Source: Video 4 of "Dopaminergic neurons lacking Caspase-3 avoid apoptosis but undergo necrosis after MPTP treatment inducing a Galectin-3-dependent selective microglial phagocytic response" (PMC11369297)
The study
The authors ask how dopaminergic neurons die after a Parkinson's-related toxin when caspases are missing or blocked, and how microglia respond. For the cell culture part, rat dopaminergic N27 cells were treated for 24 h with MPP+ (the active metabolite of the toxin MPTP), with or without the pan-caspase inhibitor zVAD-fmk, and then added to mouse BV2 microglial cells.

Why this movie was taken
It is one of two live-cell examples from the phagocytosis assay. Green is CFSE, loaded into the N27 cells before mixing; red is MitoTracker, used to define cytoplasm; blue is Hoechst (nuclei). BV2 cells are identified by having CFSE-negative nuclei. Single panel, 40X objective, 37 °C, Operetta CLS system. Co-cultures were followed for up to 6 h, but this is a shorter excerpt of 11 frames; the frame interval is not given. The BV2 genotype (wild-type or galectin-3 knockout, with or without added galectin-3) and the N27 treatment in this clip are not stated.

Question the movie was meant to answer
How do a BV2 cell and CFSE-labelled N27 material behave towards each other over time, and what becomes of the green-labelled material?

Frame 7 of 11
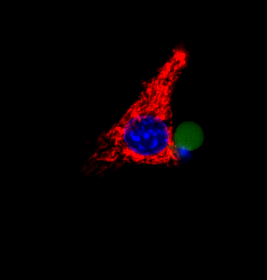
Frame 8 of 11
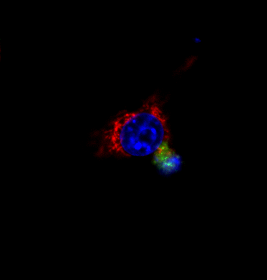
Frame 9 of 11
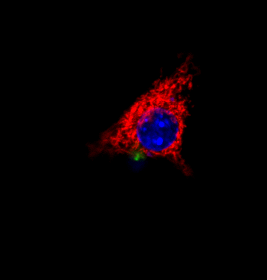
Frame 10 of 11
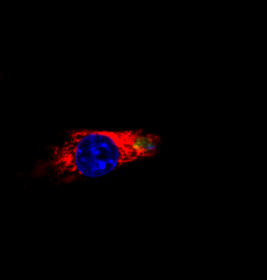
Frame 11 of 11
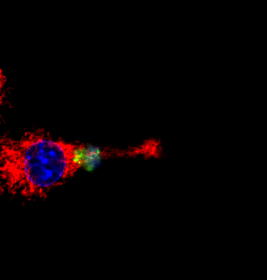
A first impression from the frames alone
The BV2 nucleus overtakes the captured remnant, then both travel together with the cargo at the rear. Seen: between frames 8 and 9 the remnant and the nucleus shift in roughly opposite directions, and the remnant moves toward the side where the cell will later go. Between frames 9 and 10 the remnant barely moves, while the nucleus travels about one and a half nuclear diameters past it. Between 10 and 11 both move together and the tail tip stays nearly fixed. Inference: the cargo may first be held by a substrate-linked or cortical anchor, then be coupled to the cell body and sorted into the rear. That would be a two-step 'hold, pass, tow' sequence, different from simple retrograde delivery of a phagosome to the nucleus. Known: large cargo and the nucleus compete for space in migrating cells, and the rear often carries bulky material. The background does not cover how a BV2 cell moves with a corpse it has not fully engulfed.

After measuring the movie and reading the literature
Does a microglial nucleus overtake its captured debris?
In one microglial cell the nucleus seems to jump past a captured piece of dying neuron and then pull it along, but the paper's own figure puts two of the key frames in the opposite order, which would remove the overtaking step and leave only a cell that crawls away with debris behind its nucleus.

First, the tests this claim needs and lacks: a secure frame order, proof that frames 9 and 10 show one object, a membrane marker and z-stack to show it is held by the cell, a drift reference, and more than one cell. The first is contradicted by the source figure; the rest cannot be run on this file.

A BV2 microglial cell has a remnant of a dying N27 neuron beside it, part green (CFSE) and part Hoechst-positive. The first reader saw the nucleus overtake this remnant and then tow it.

As played, the displacements are there, each in one interval of one cell. Between frames 8 and 9 nucleus and remnant shift in opposite directions. Between 9 and 10 the nucleus moves 65 px, 1.5 diameters, while the green part moves 11–12 px at five thresholds. Between 10 and 11 nucleus and remnant travel together, 52 and 57 px. But the Hoechst part moves 22 px during the "hold", and the remnant's axis turns by about 80° as its direction from the nucleus changes, which does not suit a fixed anchor. Random placement in the rear sector gives as small a step about one time in three.

The main problem is in the paper. Fig. 8e labels movie frame 9 as 60' and movie frame 8 as 90'. In that order nucleus and cargo both move left into frame 10, and hold and pass vanish. I could not decide which order is right: nuclear rotation and the fall in nuclear Hoechst mildly favour the movie; printed times and mitochondrial shape favour the figure.

Evidence against my plainer reading: the small green step is robust; nucleus–cargo distance grows from 32 to 46 px, so coupling is not rigid; and unattached corpses in Video 3 lie just as near a nucleus, so closeness is weak proof. Late uptake or a different particle also remains possible, since the frame 9 Hoechst is dim and off the mitochondrial area. Video 3 offers no travelling cell with captured cargo.

What survives either order is one interval in which one cell crawls with debris just behind its nucleus. Related behaviour is known: Dictyostelium dragging particles, endo-lysosomes at the rear of T cells, centrosomes behind the nucleus. Anchor and two-step sorting are unsupported inference. The useful by-product is the order conflict between Fig. 8e and Video 4. Suppl. Fig. 5 was not available.

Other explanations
1. Frames 8 and 9 swapped in the movie, so the pass is an assembly error: about 45% as a separate question (overlaps with the best explanation). For: Fig. 8e times, shape continuity of 7–9. Against: monotonic nuclear turn and Hoechst sum. The figure may be the one in error.
2. True hold–pass–tow with an anchor: about 6%. For: green step of 10.7–12 px during a 65 px nuclear step, at all thresholds. Against: Hoechst part moves 22 px, axis turns about 80°, the remnant moved 27–34 px one step before, and it needs the movie order.
3. Remnant outside the cell until frame 10, then taken up: about 18%. For: frame 9 Hoechst is off the red area and dim; proximity alone does not show attachment. Against: green part borders mitochondria in frames 8 and 9. MitoTracker does not show the membrane.
4. Different particles in frames 9 and 10: about 10%. For: several N27 bodies come and go in frames 3–7; summed green falls about fivefold from 8 to 9 and rises about fourfold from 10 to 11. Against: the same two-part object, Hoechst outward, in 4 of 4 frames; focus can change the sums.
5. Stage drift: cannot create relative motion of nucleus and cargo, but could alter which of them looks still in 9→10. Not testable; 10→11 tail tip x moves 3 px.

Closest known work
Nearest: PMC6364505 (passages opened): Dictyostelium picks up particles on contact and drags them; 24 of 44 contacts led to transport. Same: a crawling cell tows cargo. Differs: synthetic particles, no nucleus tracked.
PMC13503823 (passages opened): endo-lysosomes gather at the uropod of migrating T cells; dendritic cell work cited. Same: endocytic bodies at the rear. Differs: small organelles.
PMC9179490 (passages opened): centrosome behind the nucleus in migrating Dictyostelium and, it says, fast leukocytes; slow macrophages often have the MTOC in front. Same: nucleus leads. Differs: no cargo.
PMC9674339 (passages opened): zebrafish microglia; phagosome and centrosome return to the soma, or phagosome forms at the soma. Same: corpse ends at the cell body. Differs: no nucleus passing cargo.
PMC7262594 (passages opened): Drosophila macrophages migrate to and engulf corpses; returned passages do not describe cargo against nucleus.
PMC4819607 (search abstract only): stored lysosomal material impairs macrophage migration.
Left as new: at most one BV2 cell with neuronal debris behind its nucleus for one interval; the pass depends on frame order. 8 title/abstract searches found no hold–pass–tow report, which is weak evidence.

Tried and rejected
- Settling the order of frames 8 and 9 by Hoechst sum, shape and nuclear texture: cues disagree and depend on focus; undecided. Texture similarity dropped as a clock.
- Using closeness to the nucleus as proof of coupling: weakened, because unattached corpses in Video 3 are 37–52 px from a nucleus.
- Using Video 3 as a repeat: the lower cell's nucleus moves about 7 px from frame 10 to 11 while its fragments go from angles 66–93° to 109–134° around it, if they are the same pieces. That suggests cargo can change side without cell travel, but identity is not secured.
- Drift reference: background clipped to zero.
- Not possible here: membrane or actin marker, z-stack, short intervals, perturbation, Suppl. Fig. 5.

